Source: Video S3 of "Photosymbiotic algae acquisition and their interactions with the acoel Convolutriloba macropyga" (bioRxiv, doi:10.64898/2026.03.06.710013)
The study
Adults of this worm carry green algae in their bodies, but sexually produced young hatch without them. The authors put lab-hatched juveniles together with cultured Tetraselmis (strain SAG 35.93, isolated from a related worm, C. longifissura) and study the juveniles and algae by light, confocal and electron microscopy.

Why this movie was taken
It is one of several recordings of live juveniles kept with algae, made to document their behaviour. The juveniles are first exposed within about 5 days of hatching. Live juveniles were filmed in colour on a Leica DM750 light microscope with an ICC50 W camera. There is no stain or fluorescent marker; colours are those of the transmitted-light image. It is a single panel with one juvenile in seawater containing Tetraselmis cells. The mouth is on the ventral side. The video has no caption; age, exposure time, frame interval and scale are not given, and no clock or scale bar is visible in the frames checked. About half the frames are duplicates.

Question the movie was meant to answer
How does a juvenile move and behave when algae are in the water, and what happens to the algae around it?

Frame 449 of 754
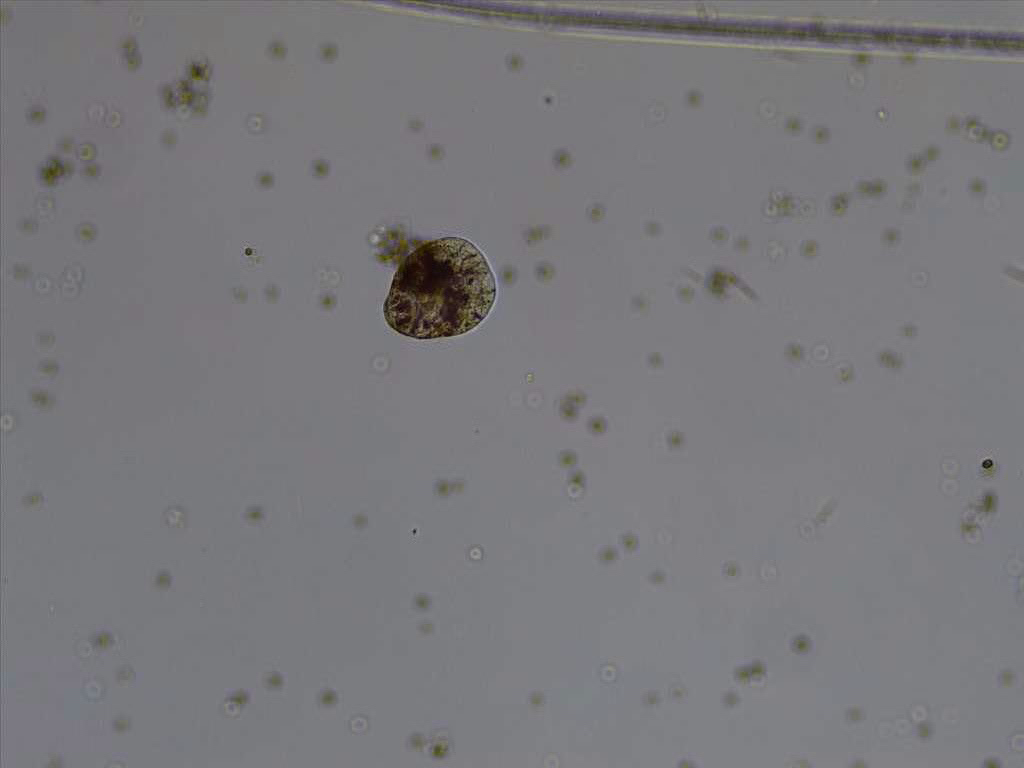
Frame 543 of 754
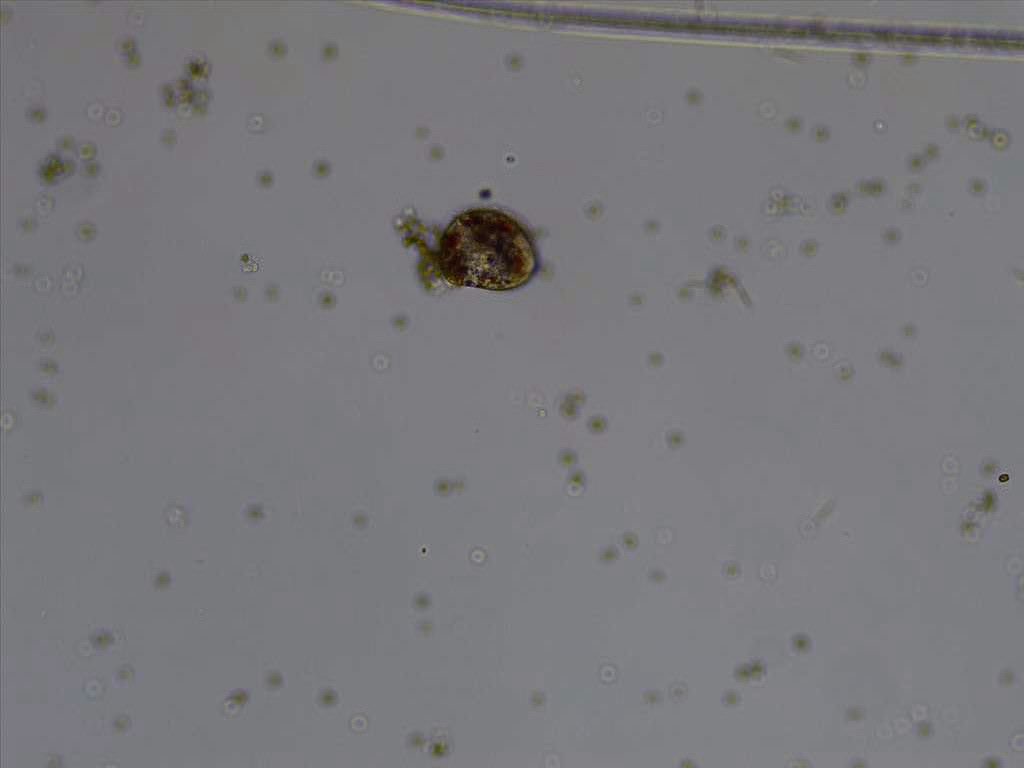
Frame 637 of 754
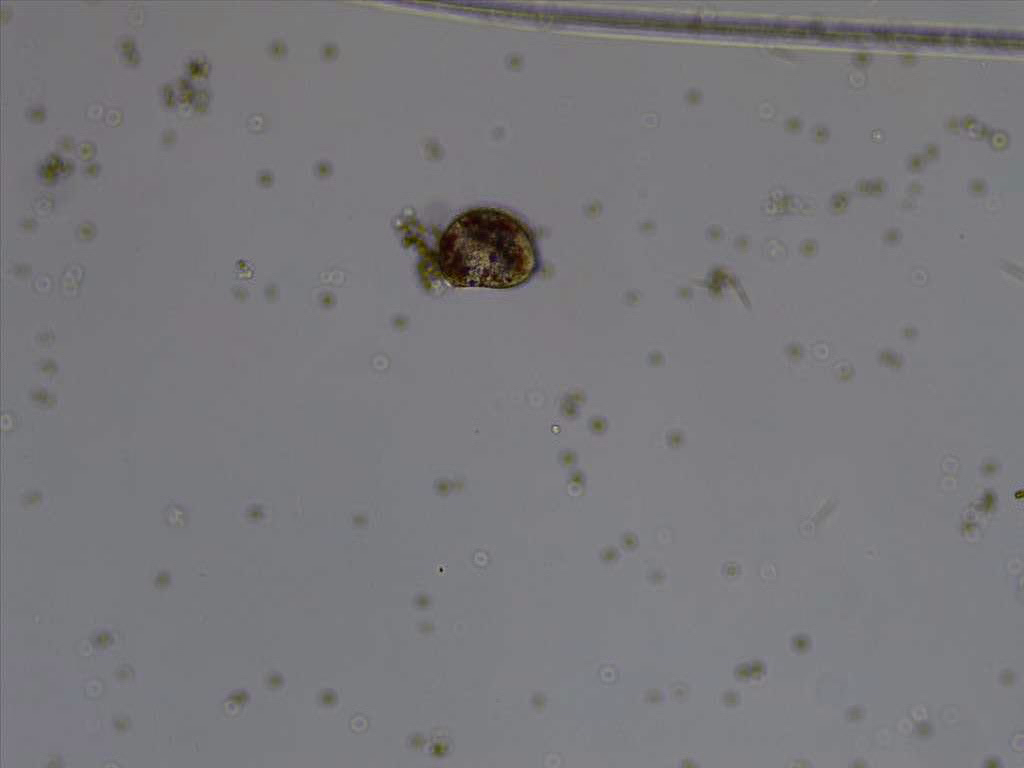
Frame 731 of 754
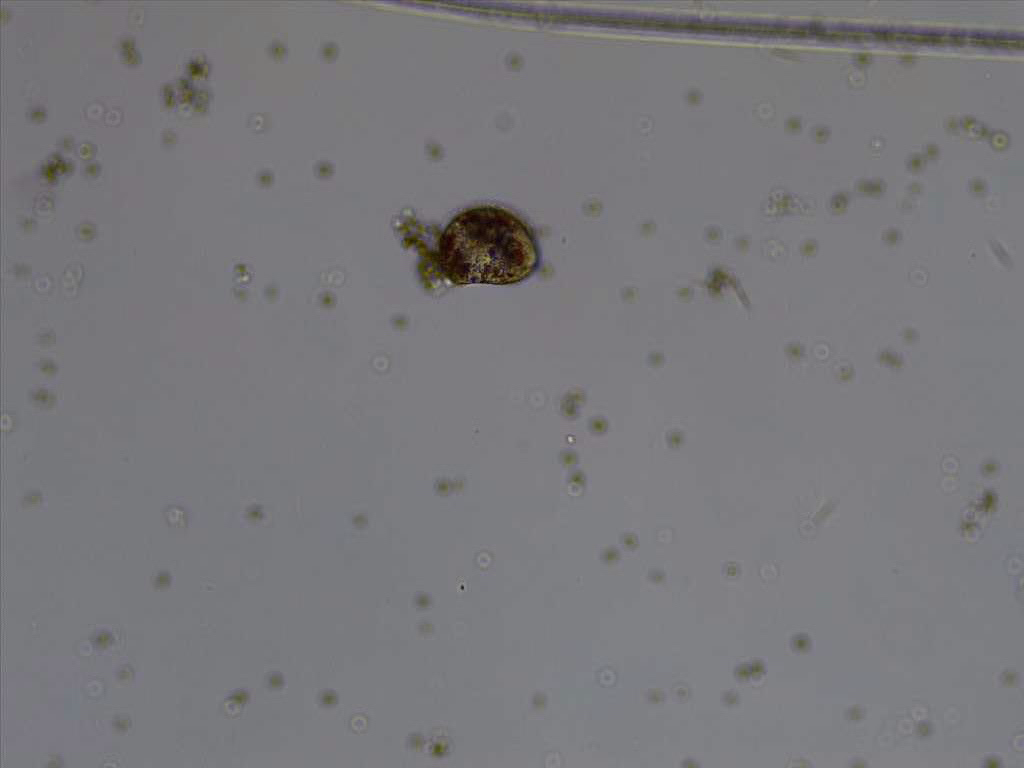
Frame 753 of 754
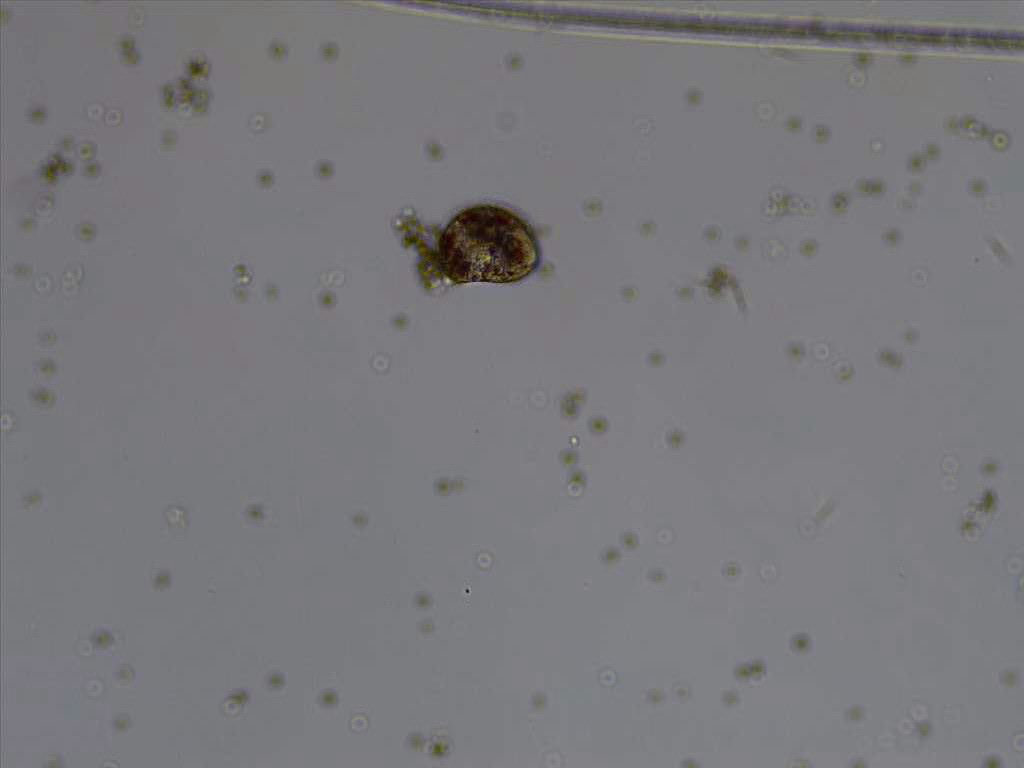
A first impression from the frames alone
Longer-range inflow appears when the worm stops, as if an anchored ciliated body had become a pump. Seen: during circling, nearby loose particles mostly sway and settled algae mostly hold position. Once the worm is parked (about frame 471), an alga beyond the convex flank accelerates to the margin, a tiny particle closes in from the flank opposite the clump, and a few algae creep toward the body. Distant particles drift in another direction. Established: a freely swimming ciliated body exerts almost no net force on water, whereas a held body with beating cilia exerts a net force and drives a longer-range flow. Inference: the onset of inflow on parking fits anchoring, perhaps through the mucus-bound clump, better than ciliary arrest. An anchored worm could then gather algae by suspension pumping, which differs from gathering by circling. Cilia beat is not resolved and the alga could swim.

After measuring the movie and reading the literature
Young worm's feeding current continues while it rests
In one movie a young marine worm that has stopped swimming draws water and algae in on one side and sheds it on the other, but water near it was already moving about as fast while it circled, so stopping was not shown to start the current.

The first reader saw particles close in on a juvenile after it stopped and proposed that anchoring had turned a swimmer into a pump. The test that claim needs, weak flow before the stop and stronger flow after it, came out against it near the body. Stopping the cilia or adding beads, which would test the mechanism, cannot be done from these movies.

The inflow itself is real in this one worm. Of six suspended particles followed near the parked animal, four approach from the upper right, at about 0.9-1.0 px per frame where unhindered and nearly 3 at the margin, against drift near 0.2. One still arrives at frames 617-753, long after a field-wide jolt at about 417-451. But one of the four turns back and two particles leave below. The alga that reaches the margin slides round it and out of focus; no capture is seen. This is a through-current.

While the worm circled, water was not idle: suspended particles swayed with median excess speeds of 0.4-0.7 and peaks of 1.0-1.9, while a settled alga stayed put. Near-body strength is similar; direction becomes steady. That the sway is the same current is inferred, since the moving body also pushes water. One fast tracer at 265-161 px, against one slow circling-phase particle at similar range, leaves longer reach open.

In S1, 74 of 76 fast coherent track pieces ahead of the worm move inward and 80 of 94 behind move outward; pieces may repeat a particle. In its one large turn the source of inflow turned too, though in smaller swings it did not track heading. Flow continues as that worm shifts along, so strict parking is not required. In S2, judged by eye, algae converge on a moving worm while one motionless pigmented body of unknown condition has no directed flow. Stillness was thus neither necessary nor sufficient in these cases. Cilia are inferred; algal swimming is unlikely because the authors report these algae as always non-swimming.

The preprint already states that medium and algae flow toward the animal, likely through cilia, citing S1 and S2; Fig. 1 adds nothing on flow. The mechanism is known too: held pilidium larvae entrain cells from a broader region than swimming ones, and modelling finds swimming and attached ciliates feed about equally well.

Verdict: genuine inflow, already reported; a stop-triggered pump is not demonstrated. What is left is a modest description of one worm's current becoming steady when it stops.

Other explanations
1. Anchoring converts a force-free swimmer's flow to a held body's flow with longer reach (about 30% that it adds measurably here). For: 1 fast tracer at r 265; S1's tail moves roughly 60 px while the head swings over about 200 (frames 1-480), with tracks reaching several hundred px. Against: no rise in near-body speed; clump as anchor untested; S1's worm also shifts (net 0.16-0.66 px/f), so it is not rigidly held; the decay exponent -0.42 is too noisy to identify a force law.
2. Ciliary beat switched on or raised at stopping (about 10%): beat not resolved; near speeds similar.
3. Drift or jolt making the inflow (under 5%): drift is about five times slower and in another direction, and inflow persists at frames 617-753. The jolt may have caused the stop (about 25%).
4. Algal swimming (about 3%): authors report the algae always non-swimming; small tracers move likewise.
5. Passive flow round any still body (about 3%): 1 still body in S2 lacks it, though its condition is unknown.

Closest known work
Nearest for the finding: the source preprint (opened): same animal and algae, inflow likely due to cilia. Left as new: only a measured through-flow and the circling/parked comparison in one worm, which did not show an onset.
Nearest for the mechanism: PMC3751302, pilidium larva (opened at passages): larvae held stationary entrain cells from a broader region upstream than if translating. Same principle; differs in being a nemertean larva held by pipette, not a self-parked acoel.
PMC12854670 (opened at passages): modelled sessile and swimming ciliates have essentially equal feeding rates, which cautions against assuming that parking gains food.
PMC4183113 (opened at passages): related acoel; juveniles ingest free Tetraselmis, worms move by cilia and secrete mucus; no feeding current in passages read.
Searches 26-28, 32-34, 37 returned no acoel free-versus-held flow study; titles and abstracts of open-access papers only.

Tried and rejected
Pooled particle speeds by distance are jitter-limited: far particles also gave 0.26 circling and 0.18 parked, so this is a weak null. The S1 power-law fit was rejected for noise; in the same unselected pool, inflow ahead at r 105-150 in frames 520-739 was only -0.03 (24 points, 9 tracks), against the clean selected result of a check. Template tracks that lost their target were discarded: static2 after the worm passed over it, and P_right, which locked onto a settled alga; the linked track of a check was used for the latter. S2 was judged by eye. Not run: phase-locking of sway to body orientation.

